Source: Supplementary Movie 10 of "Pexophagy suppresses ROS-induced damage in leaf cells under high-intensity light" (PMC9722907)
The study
The authors use Arabidopsis thaliana wild-type plants and autophagy-deficient mutants (atg2, atg7 and others) to ask how peroxisomes are handled by autophagy in leaf mesophyll cells exposed to light, and what this means for oxidative damage.

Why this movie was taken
It belongs to the part that follows a marker of the lipid phosphatidylinositol 3-phosphate (PtdIns3P) in living cells, for comparison with similar movies of the autophagy protein ATG18a. Magenta is RFP-PTS1, which labels peroxisomes; green is GFP-2×FYVE, which binds PtdIns3P. Single confocal view. The genotype is not stated in the text available; the order of the movies suggests wild type, but atg7 is possible. Companion movies used plants adapted to normal white light (100 μmol m−2 s−1). The printed clock runs from 00:00 to 01:35, read as min:s; time-lapse images in this study were taken every 5 s. A scale bar is drawn without a label; it is 10 µm in companion movies, not confirmed here.

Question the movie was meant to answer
Where is the PtdIns3P marker relative to peroxisomes, and does its position or shape change over time?

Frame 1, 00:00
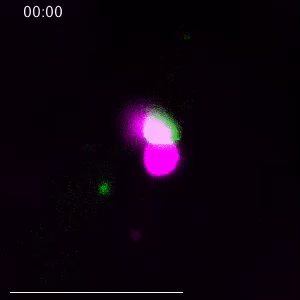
Peroxisomes in a leaf mesophyll cell oxidise photorespiratory glycolate and so produce hydrogen peroxide, which their catalase breaks down. From other work, worn or oxidised peroxisomes are removed by pexophagy: a phagophore grows around the organelle and delivers it to the vacuole. The class III PI3-kinase complex makes PtdIns3P on the forming membrane, and the lipid helps recruit ATG18a, which works with ATG2 in membrane expansion. RFP-PTS1 fills the peroxisome matrix here, while GFP-2×FYVE reports PtdIns3P on any accessible membrane, including endosomes. The movie tests whether the lipid stays with particular peroxisomes and whether its domain changes shape.

At the start, PtdIns3P is concentrated on one member of a small peroxisome cluster. The marker overlaps that peroxisome heavily and extends past its outer side as a curved cap, yet it stops abruptly at the adjoining peroxisome, which carries almost none. A third, blurred peroxisome beside them probably lies partly out of focus. This selectivity fits a phagophore-associated domain, but one frame cannot exclude an endosome pressed against the organelle, and clipped brightness may hide a rim. Marker puncta away from the cluster are probably endosomes. Nothing yet shows engulfment, and the unstated genotype leaves open whether it could be completed.

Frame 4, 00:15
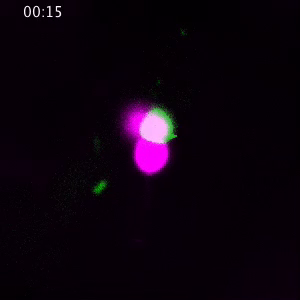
The PtdIns3P domain stays with the same peroxisome while its neighbour moves, which makes a chance overlap or a passing endosome less likely. The unlabelled peroxisome swings sideways beneath its marked partner, by roughly half a micrometre if the bar is 10 µm, yet gains no marker, and the cap keeps covering the marked organelle's outer side. The membrane carrying the lipid is therefore probably attached to that peroxisome, as a phagophore would be, although a tethered endosome would behave the same way. The small shifts probably reflect cytoplasmic motion and actomyosin forces.

The cap now looks narrower and crisper, with a small point where the two peroxisomes meet. A similar point was hinted at earlier and then faded, so it may be a membrane edge moving through focus rather than growth. The cap has not advanced around the organelle. The separate punctum, probably an endosome, dims, recovers and then looks elongated, consistent with movement or reorientation near the focal plane.

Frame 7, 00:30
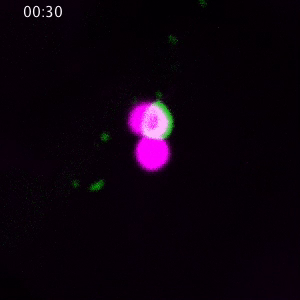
The PtdIns3P membrane now looks like a hollow ring or cup rather than a filled patch, which fits the phagophore reading, though the hollow may not be new. The patch was clipped across its whole width at 00:15. By 00:30 the clipped area has shrunk by about a third, so a dimmer middle that was hidden before can now show. It leaves a bright, still clipped rim with matrix signal inside and a continuous cap outside, and the rim is weakest toward the third peroxisome. That neighbour sharpens over the same interval, so the cluster has probably also moved through the focal plane, from a grazing view of the membrane to a cut through it. Neither expansion nor lipid leaving the centre is needed. A ring in one plane does not show closure, and a ring-shaped endosome remains possible.

The third peroxisome now merges with the marked one, so the lipid might instead cover one side of a single larger organelle. The lower peroxisome stays unmarked. The pointed projection is gone, so it was not a lasting extension. A small punctum, probably an endosome, now nearly touches the cap, without visible fusion.

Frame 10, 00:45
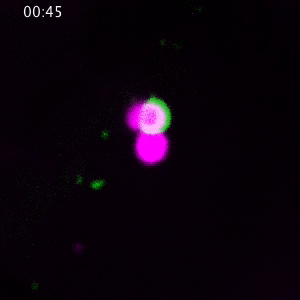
The PtdIns3P membrane stays on its peroxisome as a ring or cup, and by 00:45 the rim looks rounder and more even, with matrix signal still inside. The cluster lurches about a fifth of a peroxisome diameter one way, then back past its starting point, and the lipid domain travels with it both times. The nearby puncta, probably endosomes, shift less and not in step, so the membrane is mechanically coupled to the organelle rather than drifting beside it. Actomyosin-driven motion probably supplies the push.

The third peroxisome blurs and shrinks again, probably leaving focus, while the marked one keeps its crisp rim. That favours two organelles at different depths over one large one. Because the ring persists as the neighbour defocuses, the hollow shape is probably real rather than a passing effect of depth. Its weakest side still faces the third peroxisome.

The cap has not spread onto the lower peroxisome. The small punctum at its edge becomes hard to separate from the cap, but fusion is not shown.

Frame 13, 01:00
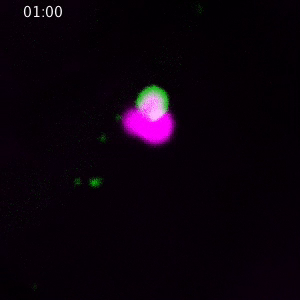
The PtdIns3P membrane turns with its peroxisome, so it is probably fixed to one face of the organelle rather than sliding over it. Over ten seconds the third peroxisome swings around the marked one by roughly an eighth of a turn, and the cap swings the same way by about as much, still facing away from it. The lower peroxisome turns in the same direction but only about half as far, so the cluster does not pivot as one rigid body. The changed direction also argues against a constant offset between channels. The lower peroxisome then slips back and merges in outline with the third, yet neither gains clear marker.

As the cluster turns, the ring's dip shifts toward the third peroxisome and largely fades, while the cap comes to cover the top and both flanks. A cup tilting from face-on toward side-on would look like this; real extension is possible but not shown. How hollow the domain looks therefore depends on orientation or depth, and on clipping of the brightest marker. Closure remains unproven.

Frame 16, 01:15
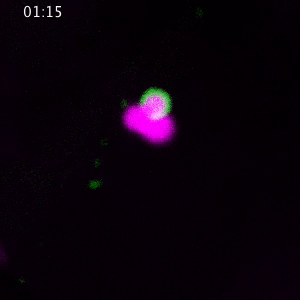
The PtdIns3P membrane again surrounds its peroxisome as a hollow cup, now with its weakest side toward the third peroxisome. Over fifteen seconds the marker on it falls by about a quarter in total, and much less of the rim is clipped. The middle thins and lets the matrix signal show through, while a rim remains over the outer face, both upper flanks and the contact with the lower peroxisome. An open phagophore seen in section could look like this. The domain becomes slightly smaller, not larger, so nothing here shows growth. The matrix signal barely changes, but the brightest separate punctum dims too, so a change in depth, bleaching or real loss of marker could each contribute to the dimming. The neighbours' edges also soften and sharpen at different times, as expected if the cluster is rocking through focus. Closure is still unproven.

The neighbours gain no clear rim of their own. A faint punctum, probably an endosome, appears farther up the third peroxisome's flank, near the cap. It may have moved there, but it does not visibly join the cap, so there is no evidence of membrane delivery.

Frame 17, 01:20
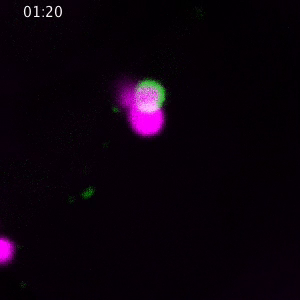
The PtdIns3P cup keeps its grip on one peroxisome while that organelle's neighbours rearrange around it. Within five seconds the whole cluster shifts, and the third peroxisome swings up the marked one's flank, separating in outline from the lower peroxisome and dimming as it probably leaves focus. The lower peroxisome pivots less in the same direction, so the three are loosely associated rather than one rigid body, probably jostled by actomyosin-driven motion. The cap's thickest part also turns, still facing away from the third peroxisome. Its diameter barely changes and matrix signal still fills the middle, which fits a tilting cup better than growth or closure.

The marker overlaps the contact with the lower peroxisome strongly, but does not spread over that organelle. Another peroxisome entering at the edge of view shows no obvious coat, extending the selectivity beyond this cluster. The small punctum, if the same one, moves away from the cap, which further weakens the idea of membrane delivery.

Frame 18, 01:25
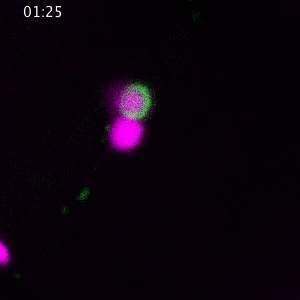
The marked peroxisome keeps its PtdIns3P membrane as the lower peroxisome pulls away, so the lipid at their former overlap belongs to the marked organelle. In five seconds their centres separate by roughly a third of a peroxisome diameter, leaving only a narrow contact, and the lower peroxisome comes away rounded and without a coat. The bright overlap at 01:20 was therefore probably the lower peroxisome's matrix signal superimposed on the cup, not extra PtdIns3P at the contact.

With that overlap gone and the marker no longer clipped, the membrane appears as an open ring around its own matrix signal. About a quarter of the circumference, facing the third peroxisome, has no rim brighter than the interior, so this section is open rather than closed. The diameter hardly changes, and both the rim and the matrix signal are weaker, so exposure and a shift in depth explain the fuller outline better than growth. The third peroxisome dims further, probably leaving focus. Faint puncta now lie beside the lower peroxisome, but they do not form a coat.

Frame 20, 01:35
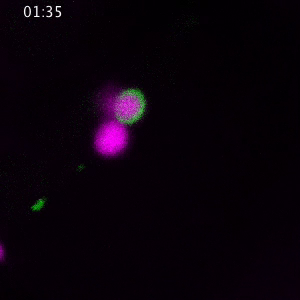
The PtdIns3P cup is still on the marked peroxisome at 01:35, while its lower neighbour swings farther out and leaves only a narrow contact. The rim is crisp over the outer face, top and underside, with matrix signal inside, and the gap toward the third peroxisome stays open over about a quarter of the circumference. Its diameter barely changes, so neither growth nor closure is shown. The rim is about an eighth dimmer than ten seconds earlier although the matrix signal is equally bright, so depth alone explains this poorly; loss of PtdIns3P or bleaching of the marker could both contribute.

A faint punctum, probably one endosome, overlaps the lower peroxisome's flank at 01:30, then lies about a peroxisome diameter away five seconds later. Such a passing contact differs sharply from the cup's lasting attachment.

Over these first 95 seconds the lipid domain moves and turns with one peroxisome without spreading to its neighbours, as a phagophore selectively attached to its cargo would. In yeast and animal cells autophagosomes form over minutes (PMC10148235), so the lack of closure cannot distinguish normal progress from an atg7-type stall.

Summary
Peroxisomes in leaf cells make hydrogen peroxide during photorespiration. From other work, worn ones are enclosed by a phagophore, where PtdIns3P helps recruit ATG18a and later steps deliver the cargo to the vacuole. In this movie, whose clock runs to 02:25, GFP-2×FYVE marks one peroxisome in a loose cluster. PtdIns3P first appears as a clipped, broad patch with an outer cap, then as a hollow ring or cup from about 00:20 to 00:30. When the cluster pivots around 00:55, the cap turns with its peroxisome. From 01:20 the lower neighbour moves outward without acquiring a coat, while the marked organelle keeps an open rim. The lipid-bearing membrane is therefore probably a phagophore attached to one selected cargo. The other main change is a steady loss of marker: the rim leaves clipping by about 01:25 and is about a third as bright at 02:00 as at 01:35, although the matrix signal at 02:00 is no dimmer and some separate puncta stay bright until 02:05. From 02:15 the marked peroxisome is only a blur, probably out of focus. Closure, vacuolar delivery and loss of the peroxisome are not seen.

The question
The PtdIns3P marker lies on one peroxisome as a cap or open cup, sparing its neighbours, with additional puncta elsewhere. The movie answers the location question clearly for one cluster: the same association is seen from 00:00 to 02:10, though faintly at the end. The domain's position in the cell and its orientation change, but it keeps its partner. Its intensity also changes, falling throughout. Whether its shape truly changes is answered only partly. The step from patch to ring owes much to less clipping and a change in focus, and the later caps and cups fit rotation; the diameter barely changes and the gap does not close through 01:45. Without ATG18a in the same cell, or the genotype, the movie cannot show that they share one membrane or that engulfment stalls.

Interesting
The marker fades from the cup faster than depth alone explains. PtdIns3P turnover or release of the membrane could do this, but bleaching of a membrane held in the imaged plane, while fresh puncta arrive, could too. Confidence is high for the fading, low for the cause; unsaturated imaging at several frame rates, with photobleaching recovery of the marker, would test it.

The cup's weak side generally faces the third peroxisome, at 00:35, 01:20 and 01:35 for example, and spans about a quarter of the rim at 01:35. A neighbour might obstruct membrane expansion, or the opening might simply lie there. Confidence is moderate for the position, low for the cause; fast volumetric imaging of clustered and solitary peroxisomes, followed by correlative electron tomography, would help.

The peroxisomes rearrange yet stay close. The lower one moves out until its centre is about 2.8 µm from the marked one at 01:55 to 02:00, if the bar is 10 µm, then returns at 02:05; a faint marker patch lies between them from 01:50 to 02:00. This suggests weak tethering or confinement, and the patch may be an endosome or a membrane strand. Confidence is moderate for the proximity, low for a tether. Tracking after actin disruption, in wild type and atg mutants with a chloroplast marker, would separate adhesion from confinement.

